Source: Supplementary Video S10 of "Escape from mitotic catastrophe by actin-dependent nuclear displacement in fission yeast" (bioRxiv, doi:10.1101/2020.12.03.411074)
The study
The authors use temperature-sensitive mutants of Schizosaccharomyces pombe and live imaging to ask how the nucleus is positioned in mitosis, especially when mitosis is blocked, and what the cytoskeleton does in it.

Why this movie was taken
It shows a cut7-22 cdc7-24 double mutant without drug. Loss of Cut7 (kinesin-5) at 36°C gives monopolar spindles and mitotic arrest; Cdc7 is a Septation Initiation Network kinase needed for septum formation and for maturation and constriction of the contractile actomyosin ring. A companion movie shows this mutant with the actin drug latrunculin A. Cells were grown at 27°C and shifted to 36°C for 2 h before imaging began. Magenta: microtubules (mCherry-Atb2) and nuclear envelope (Cut11-mRFP, also on spindle pole bodies), sharing one colour. Green: F-actin (LifeAct-GFP). Single panel, one cell, long axis horizontal. Printed clock 0 to 44 min; no scale bar is visible in the two frames checked.

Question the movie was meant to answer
Where does the nucleus lie along the cell axis over time when ring maturation and constriction are impaired, and what does F-actin look like meanwhile?

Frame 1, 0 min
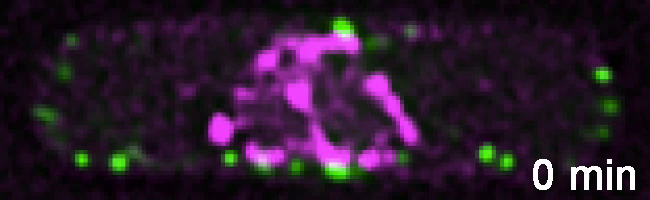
In fission yeast, interphase microtubule bundles push against the cell tips and keep the nucleus central. In mitosis these bundles give way to an intranuclear spindle inside an envelope that stays largely closed. Cut7 normally helps separate the spindle poles, so its loss leaves a monopolar spindle and arrests mitosis. An actomyosin ring assembles around the cell middle, and Cdc7, acting in the Septation Initiation Network, supports its maturation, constriction and septum formation. With both impaired, the movie asks whether a nucleus in blocked mitosis still moves off centre when the ring cannot mature and close.

After 2 h at 36°C, the nucleus still sits near the middle of the cell, where Cut11 and Atb2 together mark a broad, irregular region. Because they share a channel, the bright rods and spots could be microtubule bundles, envelope or spindle pole bodies, so I cannot identify a monopolar spindle or fix the mitotic stage. LifeAct marks F-actin spots at both tips, probably endocytic patches, and brighter spots on opposite sides of the medial cortex beside the nucleus. That pair could be a ring seen in cross-section or just patches; the cell outline shows no furrow, so nothing has constricted yet.

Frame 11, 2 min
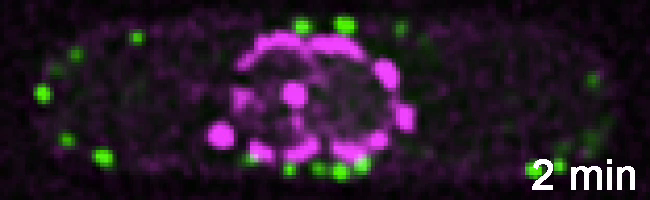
The nucleus holds its central position over these two minutes while its outline becomes easier to read. The labelled structures, a tangle of rods and patches at the start, now trace a rounded, beaded boundary, so much of this signal is probably Cut11 in the envelope. The straight rod on one side of the nucleus has given way to separate spots along that boundary. Either a microtubule bundle shortened or a flattened stretch of envelope rounded up or shifted in focus. One bright focus inside the outline persists, with a fainter strand below it. It could be a spindle pole body with short monopolar microtubules, but the shared channel cannot settle that.

LifeAct spots at both tips are rearranged from one minute to the next, as expected for short-lived endocytic patches. Spots persist on both medial cortices and become more numerous beside the nucleus, without merging into a clear ring or indenting the cell.

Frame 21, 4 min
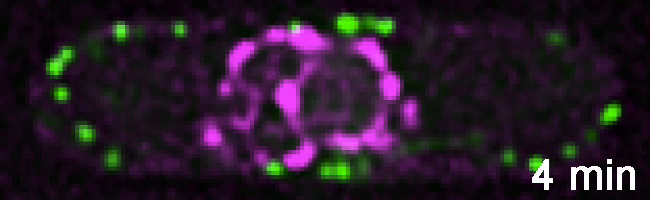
The nucleus stays near the cell middle while its envelope keeps changing shape. The stretch facing one medial cortex rises to a blunt point beneath the LifeAct spots at 3 min and is rounded again by 4 min. A reversible change like this suggests a flexible envelope or a shift in focal plane, not sustained pulling on the nucleus. The inner focus persists and lengthens across the nucleus, with its strand still reaching toward the envelope. This fits short microtubules growing from unseparated spindle poles slightly better than before, but a fold of Cut11-labelled envelope would look similar.

LifeAct spots remain on both sides of the medial cortex while those at the tips keep rearranging. Individual endocytic patches usually last well under a minute, so this persistence favours a ring in cross-section or a site where patches keep renewing. No furrow forms. A faint LifeAct strand, probably an actin cable, now runs along one side from near the nucleus toward a tip.

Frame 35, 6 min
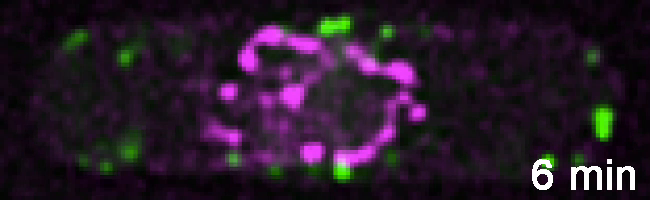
The nucleus stays central, with no sustained drift toward either tip, while its envelope keeps changing shape. By 6 min the side facing one tip is drawn into a blunt corner, and the opposite side shows only as scattered spots and short pieces. No rod reaches that corner, so I cannot attribute it to microtubule pushing; a slack envelope or a shift in focal plane would also explain it.

The inner focus persists, but the extension seen at 4 min is gone by 5 min, and a faint strand runs from it toward the opposite medial cortex at 6 min. A stable focus with changing strands fits unseparated spindle poles with short, dynamic microtubules somewhat better than a fixed envelope fold, though changing folds remain possible.

LifeAct spots still flank the nucleus on both medial cortices, with no furrow, so any ring present is not visibly constricting. Tip patches keep turning over and are dimmer at one tip by 6 min, and the earlier cable-like strand is no longer visible.

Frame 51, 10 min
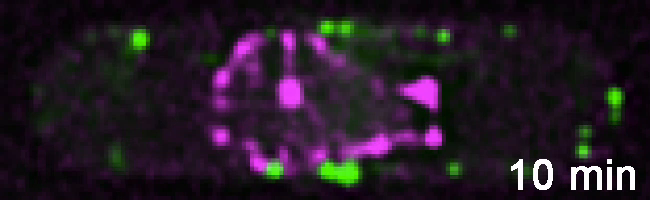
The nucleus stays at the cell middle, but its envelope tapers toward one tip as the blunt corner noted earlier develops. Bright Atb2/Cut11 material persists there and by 10 min forms a compact wedge and a separate spot at the narrow end, joined on one flank by a drawn-out line. The opposite side of the nucleus moves little, so this is a local change in shape, not displacement of the whole nucleus. Envelope bunching or tethering, or a microtubule bundle beside it, could produce the wedge; the shared channel cannot say which.

The inner focus barely moves and does not split, while a straight strand links it to the envelope near one medial cortex at 10 min. One stable focus with changing strands further favours unseparated poles carrying short microtubules.

LifeAct spots remain on both medial cortices, brighter on one side by 10 min, without a furrow. This persistence still fits a ring that is not constricting, or renewed patches. Cable-like LifeAct strands lie toward the other tip at 8 to 9 min; by 10 min strands instead run from one medial spot along the tapering flank of the nucleus, toward the tip the lobe faces. F-actin cables are thus present beside the envelope, though nothing shows that they shape it.

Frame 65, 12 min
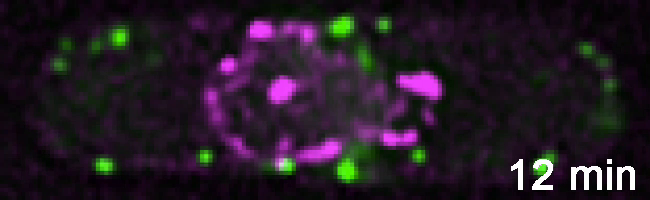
The nucleus remains medial, but its narrow end is becoming a distinct small lobe. Atb2/Cut11 signal in the wedge and spot forms a hooked outline around a dark interior at 11 min. By 12 min, bright pieces lie on two sides, with a fainter strand facing the main nucleus. Pinched or folded envelope could produce this, perhaps around the nucleolus, which often excludes soluble nuclear proteins; a vacuole beside the envelope would look similar.

LifeAct now marks fainter material extending inward from both medial cortices, beside the shoulders where the nucleus narrows, including an oblique streak at 12 min. F-actin could be starting to press on the nucleus there, but cables or a ring partly out of focus also fit. No furrow is visible.

The inner focus stays single. Its strand to the medial cortex is gone by 11 min, when another points toward the narrow end; that too is gone by 12 min. This continues to fit unseparated poles with dynamic microtubules. The focus and rounded side shift only slightly away from the lobe, too little to call displacement.

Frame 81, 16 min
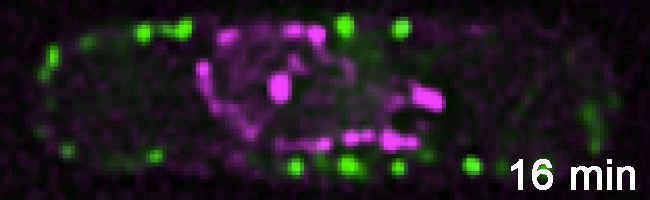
The nucleus keeps its narrow lobe while its main body begins to creep the other way. Each step is tiny, but by 16 min the side away from the lobe has advanced about 5% of the cell length since 0 min and the inner focus about 3%, so slow displacement may be starting beneath the change of shape. The two bright Atb2/Cut11 pieces still flank a dark interior. The outline facing the main nucleus changes: the main body looks rounded and almost closed off at 15 min, but by 16 min a line of signal along one flank again runs toward the lobe. Because that separation reverses, it gives no evidence that the lobe has pinched off; folding or a focal shift is likelier.

The brightest LifeAct spots stay opposite each other at the shoulder where the nucleus narrows, while tip patches keep rearranging. That paired, fixed position strengthens the case for a ring in cross-section, still without a furrow. Faint F-actin also runs obliquely from one spot along the shoulder at 13 to 15 min, becoming a diffuse haze by 16 min. It may contact the envelope, but pushing is unproven.

The inner focus remains single, with a short strand at 16 min, consistent with unseparated poles.

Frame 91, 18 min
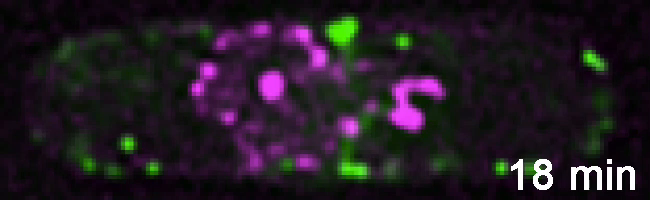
The nucleus is narrowing at the level of the actin ring, so its lobe now looks nearly separate from the main body. At 17 min a LifeAct-labelled strand runs obliquely inward from one medial cortex to the envelope at the base of the lobe. By 18 min F-actin extends inward from both cortical sites, the flank line toward the lobe is gone, and the lobe is a compact hook of Atb2/Cut11. F-actin in the gap makes squeezing of the nucleus at the ring plane more plausible, but a thin bridge outside the focal plane could remain. The paired cortical signal is more concentrated, which favours a ring, though no clear furrow indents the cell.

The focus moves a little further from the lobe and now lies about 4% of the cell length from where it began. The slow creep of the main body away from the actin plane therefore continues as F-actin gathers there; timing alone does not show that F-actin drives it. At 17 min several short strands radiate from the focus, and by 18 min it is compact again. This is the best evidence so far for a monopolar spindle with short, dynamic microtubules.

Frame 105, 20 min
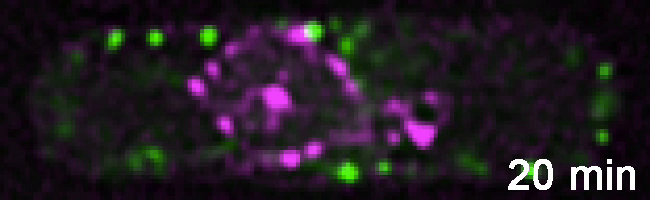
The narrowing between the nucleus and its lobe relaxes, so the near-separation at 18 min was not a completed pinch. A line of Atb2/Cut11 signal again runs along one flank toward the lobe at 19 min, and by 20 min both flanks converge on it, giving the main body a broad taper. A flexible envelope that is still continuous, or tethered to the lobe, would behave this way, though a focal shift could contribute. The hook breaks into three pieces, then dimmer pieces around a dark interior, which favours a small envelope-bound or folded compartment over a single microtubule bundle.

F-actin weakens as the narrowing eases: LifeAct loses its large spot on one medial cortex and most inward strands, while the opposite spot persists. This loss weakens the earlier inference that the ring was becoming more concentrated; renewing patches remain possible. No furrow forms.

The nucleus stays medial; its far side bulges at 19 min and returns. The single focus bears short projections at 20 min, consistent with unseparated poles.

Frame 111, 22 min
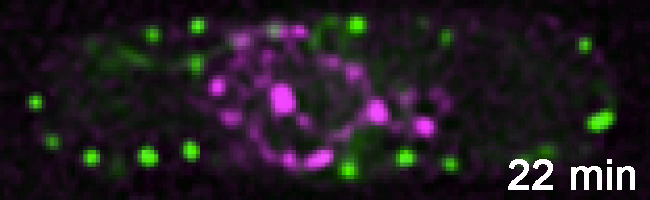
The nucleus narrows again at the plane of the medial actin, while beaded Atb2/Cut11 signal still links it to the lobe. At 21 min its flanks converge on a thin, spotted bridge between LifeAct streaks reaching inward from both medial cortices. By 22 min the main body tapers to one bright spot at its apex, with a faint link to a second spot in the dimmer lobe. F-actin and nuclear narrowing have now returned together after easing together, which makes squeezing or wedging more plausible, though shifts in focal plane could affect both.

The second medial LifeAct spot is back opposite its partner, so its loss at 20 min was brief and weighs less against a ring than I suggested. The inward streaks fade to haze by 22 min, and no furrow forms. Patches line the cell sides, and a short cable-like strand appears on the side away from the lobe.

The single inner focus and the side of the nucleus away from the lobe slip back slightly toward the lobe, undoing part of the earlier creep. The movement away from the actin plane is therefore halting rather than steady, and at this stage deformation still exceeds displacement.

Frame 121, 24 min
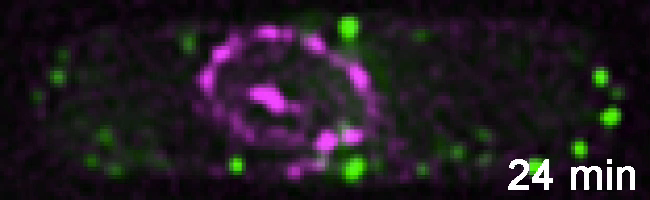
The nucleus loses its lobe and rounds up, so most of it now lies on one side of the medial actin. At 23 min the main body is already rounder, with only a short tail reaching toward the lobe, a bright hook of Atb2/Cut11 around a dark interior. By 24 min the lobe is gone, and two bright pieces sit on the envelope beside the LifeAct spot at one medial cortex. The lobe may have been drawn back and folded there, or detached or left the focal plane; a change within one minute cannot distinguish these.

The paired LifeAct spots end larger and directly opposite each other, after one side briefly broke into several weaker spots. This again favours a ring, and the far envelope lies close to its plane, but no furrow forms. The inner focus elongates into a short bar without splitting and resumes its slow shift away from the former lobe. The rounded body is now centred about 4 to 5% of the cell length from its starting place, because both of its faces, not just the lobe side, have moved the same way. This is real displacement, though small.

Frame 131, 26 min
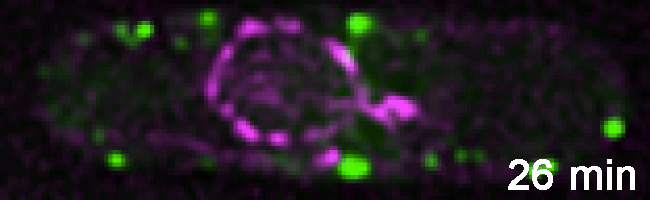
The nucleus regains a narrow extension through the plane of the medial actin, so the lobe's disappearance at 24 min was not a lasting loss; it had probably folded or left focus. By 25 min a bright hook of Atb2/Cut11 projects past the actin plane from the edge of the envelope. At 26 min both flanks of the main body converge on a thin neck leading to it. This supports a persistent tether, though the neck may be envelope, microtubules or both.

Faint LifeAct signal lies along the envelope and around the base of the hook, between the paired cortical spots. One spot breaks into several at 25 min and is compact again by 26 min. F-actin is thus placed to confine the neck, but no furrow forms and the main body does not clearly move.

The inner focus, still a short bar at 25 min, is replaced by faint curved signal at 26 min. The unseparated poles probably left the focal plane, although microtubule shortening could contribute. In the same minute a thin, straight line appears outside the nucleus, along one cell side toward the nearer tip. It is probably a cytoplasmic microtubule bundle, the first clear one here.

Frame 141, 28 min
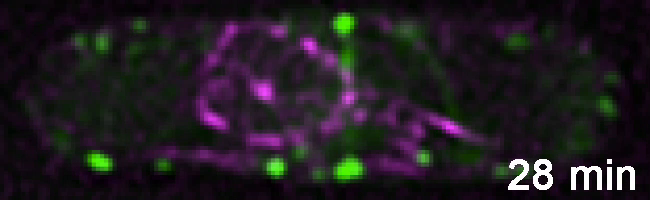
The nucleus stays mostly on one side of the medial actin, with its neck first closing to a point and then blunting. At 27 min its flanks converge just beyond the actin plane, and the apex all but touches the hook. By 28 min that face is broader and flatter, and it ends where a straight LifeAct strand reaches inward from one medial cortex. LifeAct already reached in from both cortices at 27 min, on either side of the apex, so F-actin is placed to limit the nucleus there, but contact does not prove pushing. The paired cortical spots persist without a furrow, and a thin cable-like strand appears beyond them.

The hook, which carries a thin trailing line at 27 min, gives way to scattered pieces and a straight oblique rod pointing toward the far tip. Its straightness suggests a cytoplasmic microtubule bundle, as do the thin lines along one cell side, so part of the "lobe" may have been microtubules. If so, some cytoplasmic array is present despite the spindle defect, perhaps signalling mitotic exit.

The single focus is back inside the nucleus, supporting a focal shift at 26 min. The main body hardly moves.

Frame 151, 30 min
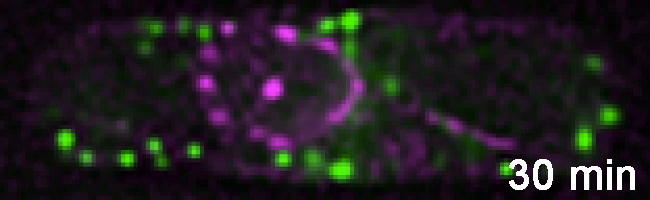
The nucleus loses its neck and rounds up, leaving a smooth convex face against the plane of the medial actin. The scattered Atb2/Cut11 pieces beyond that plane largely disappear by 29 min, and no link to the former lobe is visible by 30 min. The straight rod remains in the cytoplasm, now clearly apart from the nucleus. This strengthens its reading as a microtubule bundle and leaves less need for an envelope-bound lobe, though a thin tether could lie out of focus. A second thin line along one cell side fades by 30 min, as a dynamic microtubule would.

F-actin now spans most of the cell between the paired cortical spots. At 29 and 30 min a faint, uneven LifeAct line runs along the rounded face, and a short strand reaches from it into the other half. It could be part of a ring blurred into view, or cables meeting at the division plane. F-actin could be acting as a barrier there, but the face bulges slightly toward it, so the actin is not visibly driving the nucleus away. No furrow forms, while cortical patches multiply along the sides.

The focus stays single and compact, and the nucleus as a whole does not travel.

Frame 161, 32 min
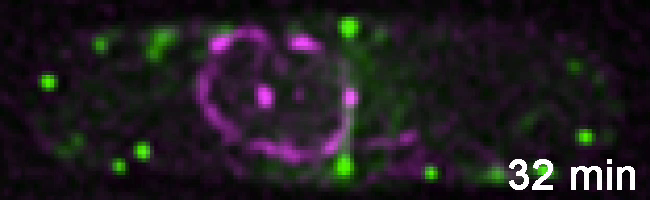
The nucleus flattens against the medial F-actin, turning the convex face of 30 min into a nearly straight one. LifeAct continues to span most of the cell at this plane: at 31 min as a line along the envelope carrying a bright spot partway across, and by 32 min as a straight stretch overlapping the envelope from one cortical spot to about mid-face, with haze and faint strands on toward its partner. The earlier bulge argued against actin driving the nucleus; this flattening makes F-actin a more plausible barrier, or even a source of push, though the nucleus could instead be pressing against it. The whole nucleus, focus included, shifts only slightly away from that plane in these two minutes. The cortical pair stays opposite with no furrow.

The cytoplasmic rod is gone by 31 min, and a short strand lies beside the nucleus at 32 min, consistent with microtubule turnover. The main focus persists; a faint second spot nearby is too weak to indicate pole separation.

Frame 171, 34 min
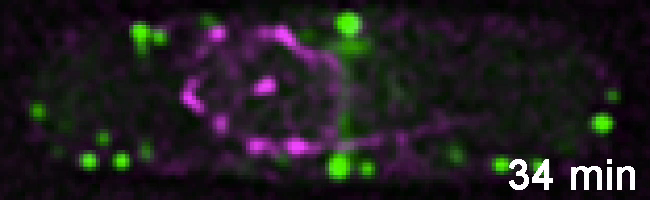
The nucleus lengthens away from the medial F-actin, and its near face, flat against that plane, backs off very slightly. At 33 min the envelope becomes egg-shaped and its far end extends slightly toward the nearer tip; by 34 min that end is a blunt, bright point. The single inner focus stays put and only tilts into a short bar, so most of this is elongation rather than travel.

The LifeAct line that has spanned the division plane for several minutes becomes straightest now. It extends inward from both cortical spots at 33 min and by 34 min runs nearly unbroken across the cell, with the envelope flat against it. Its straightness and position strengthen the case for a ring, with part of its circumference blurred into view, though F-actin spanning the interior would look similar. The small retreat of the near face is compatible with a gentle push as well as with a barrier, but no furrow forms and no force is visible.

The short strand beside the nucleus becomes a longer, thin line past the actin plane into the other half, probably a growing cytoplasmic microtubule bundle. It does not visibly reach the tip, so pushing from there is unsupported.

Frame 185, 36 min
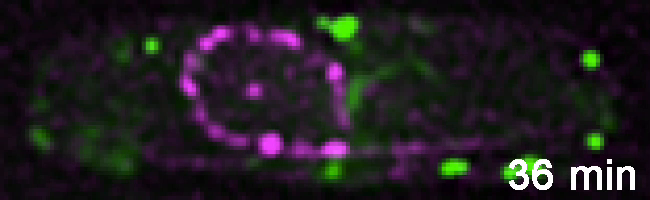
The nucleus recovers a smooth, rounded far end, but in a new place: it now lies farthest from where it started. The envelope is egg-shaped at 35 min and blunter by 36 min, with a straight, slightly slanted near face just clear of the medial actin plane. Both faces are about 8% of the cell length from their positions in the first minutes, and the single, compact focus about 7%. The whole nucleus has therefore been displaced slowly toward one half, while still far from the tip.

F-actin follows the near face across most of the cell at 35 min, thickened toward one side, then becomes a short piece against mid-face continuing as an oblique strand into the other half. One cortical spot also dims sharply. This branching looks more like cables meeting the nucleus than a ring edge, weakening the ring reading of 34 min, though F-actin could still act as a barrier or push. No furrow forms.

The thin line past the actin plane breaks into pieces at 35 min, then reappears straighter along the cell side, with a fainter stretch alongside the nucleus, consistent with dynamic cytoplasmic microtubules.

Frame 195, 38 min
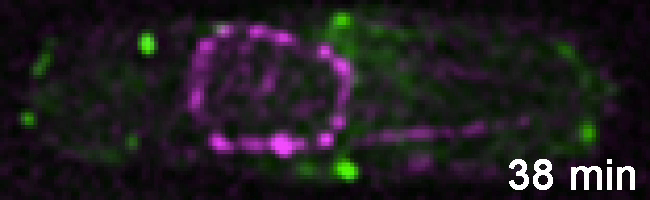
The nucleus changes shape again without moving away from the medial F-actin. Its slanted near face bulges into a smooth curve by 37 min, just as the LifeAct strand lying against it disappears. By 38 min the whole envelope is boxier, with a flattened far end but a near face still at the actin plane. The bulge fits F-actin having restrained that face, although envelope flexibility alone could produce it.

LifeAct is again concentrated in two cortical spots directly opposite each other at 38 min, so the dimming at 36 min was brief. Diffuse F-actin spreads from one spot beside the nucleus, but no furrow forms.

The cytoplasmic line fragments at 37 min, then a straight, oblique line extends from near the nucleus most of the way to the far tip, probably a regrown microtubule bundle. It does not visibly reach the tip or displace the nucleus. The inner focus dims into a short, tilted bar, which may reflect short microtubules or a focal shift rather than pole separation.

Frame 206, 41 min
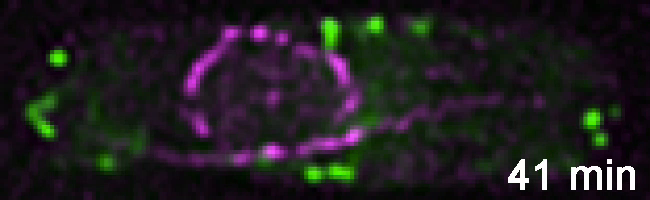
The nucleus stays beside the medial F-actin while a longer cytoplasmic microtubule array forms along it. The line reaching into the other half shortens by 39 min and is replaced by a curved strand at 40 min. By 41 min a long, gently bent line skirts one side of the nucleus and extends into both halves of the cell. This is probably a bundle, or overlapping bundles, resembling an interphase array, which strengthens the suggestion of mitotic exit. Neither end clearly reaches a tip, and the nucleus has not moved along the cell axis.

At 39 min, a LifeAct strand between the two medial cortices bows away from the nucleus, leaving a gap; it is gone by 40 min. The near face does not advance into that gap, so direct contact with F-actin cannot be all that holds it there. The cortical pair becomes clusters of spots by 41 min, still without a furrow.

The inner focus blurs, then returns as one faint spot, giving no sign of pole separation.

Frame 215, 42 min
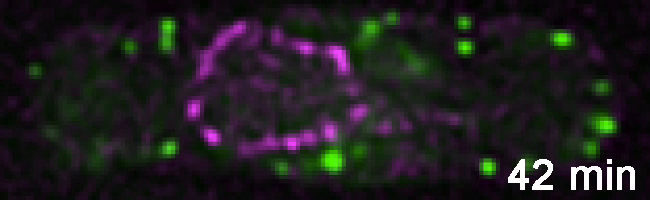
The nucleus stays beside the medial actin while the long cytoplasmic microtubule array disappears from alongside it. By 42 min only a faint, broken strand continues into the other half, and the side of the nucleus the array skirted shows a beaded line, probably Cut11 in the envelope. Fission yeast microtubules can shrink several micrometres in a minute, so depolymerisation is possible. However, the inner focus also gives way to faint streaks, so a focal shift probably contributes. This brief appearance makes the array weaker evidence for a stable interphase array and mitotic exit.

The envelope becomes more angular, with its near face slanting to a blunt corner, but the nucleus shifts too little along the axis to count as movement.

LifeAct patches now dot both cell sides and one tip, while the other tip loses its bright group. At the medial cortex, one strong spot faces weaker, offset spots with an oblique haze. This looks more like renewing patches and cables than an intact ring, and no furrow forms.

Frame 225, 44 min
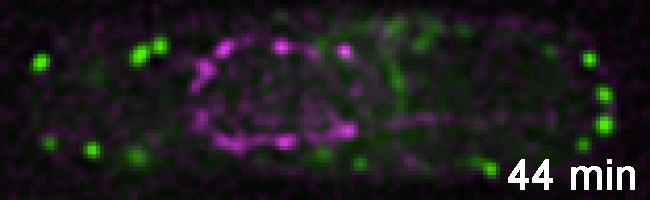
The nucleus ends the movie displaced to one side of the medial actin plane, with its near face beside that plane and still far from the tip. Its slanted near face squares up by 43 min, then dims in places by 44 min, so the envelope keeps flexing or shifting focus. The inner focus cannot be picked out, leaving the final spindle state unclear.

F-actin rearranges without closing a ring. LifeAct marks large spots on one medial cortex and a band along the other at 43 min; by 44 min both have weakened, and a curved strand reaches inward across part of the cell. A gap separates this strand from the nucleus, so it is not visibly pushing, and no furrow forms.

A thin, probably microtubule, strand in the other half changes angle and fades; at 44 min it starts at or very near a corner of the nucleus and does not visibly reach the tip.

Over 44 min the nucleus has shifted by about 6 to 7% of the cell length, after peaking near 8% at 35 min. A small movement therefore occurs while medial F-actin assembles and no furrow forms. This fits a need for ring constriction in moving the nucleus further, but not for starting to move it; one cell cannot establish either.

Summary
Interphase microtubules normally center the fission yeast nucleus. Losing Cut7 leaves spindle poles unseparated and arrests mitosis, while Cdc7 supports actomyosin ring maturation and constriction. Here the nucleus began medial, and from 2 min a mostly single inner Atb2/Cut11 focus, sometimes with short strands, suggested a monopolar spindle. From about 10 to 27 min, a narrow extension reached through the medial F-actin plane, repeatedly narrowing and relaxing, while the main body crept haltingly the other way. By 30 min the nucleus had rounded up, almost wholly on one side of that plane. F-actin spanned most of the cell there from about 29 to 35 min, and the near face flattened against it. By 35 min both faces of the nucleus, and its focus, had moved about 7–8% of the cell length; it then slipped back slightly. Paired LifeAct spots usually flanked the middle, probably a ring in cross-section, but became disorganized after 41 min. No furrow formed. Thin cytoplasmic microtubule strands came and went from about 26 min.

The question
The nucleus is displaced, but only a little. It straddles the medial F-actin at 0 min, with about 30% of the Cut11/Atb2 signal beyond that plane; by 33–35 min only about 11% remains there, and the nucleus never approaches a tip (compare 0, 12, 24, 35 and 44 min). F-actin meanwhile forms turnover-prone patches, persistent paired medial spots, cables, and a line across the division plane, without visible constriction. In the companion movies, the midpoint of the envelope signal shifts more in the cut7-22 single mutant (about 8–9%, with dense F-actin filling the plane) and hardly at all in this double mutant with latrunculin A (about 1%), against about 6% at its peak here. One cell each, this fits an F-actin-dependent movement that starts without constriction and needs ring maturation or constriction to go further.

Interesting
First, F-actin reached inward as the nucleus narrowed at 17–18 and 21 min, and weakened as it relaxed at 20 min. An unconstricted ring or its cables might squeeze or wedge the envelope. Confidence is low to moderate, because focal shifts could affect both. Three-dimensional imaging with separate Cut11 and myosin-light-chain labels, with and without latrunculin A, would test it.

Second, the nucleus was pushed or held farthest from the plane just as F-actin spanned it (29–35 min), and its near face bulged when a strand vanished at 37 min, yet hardly advanced into the gap at 39 min. F-actin may push gently or act as a partial barrier. Confidence is low; cutting strands by laser, or removing cables with a *for3* deletion, could test whether the face recoils.

Third, probable cytoplasmic microtubules were most extensive at 41 min, while the inner focus dimmed from 36 min although the envelope stayed bright. Cut11 is enriched at spindle poles only from prophase to mid-anaphase (PMC5981266), so both changes could signal slippage out of mitosis. I am fairly confident of the microtubules but not of exit, as the array was brief and the focus may have left the focal plane. A cyclin B (Cdc13) reporter, with tubulin in its own color, would distinguish slippage from arrest.

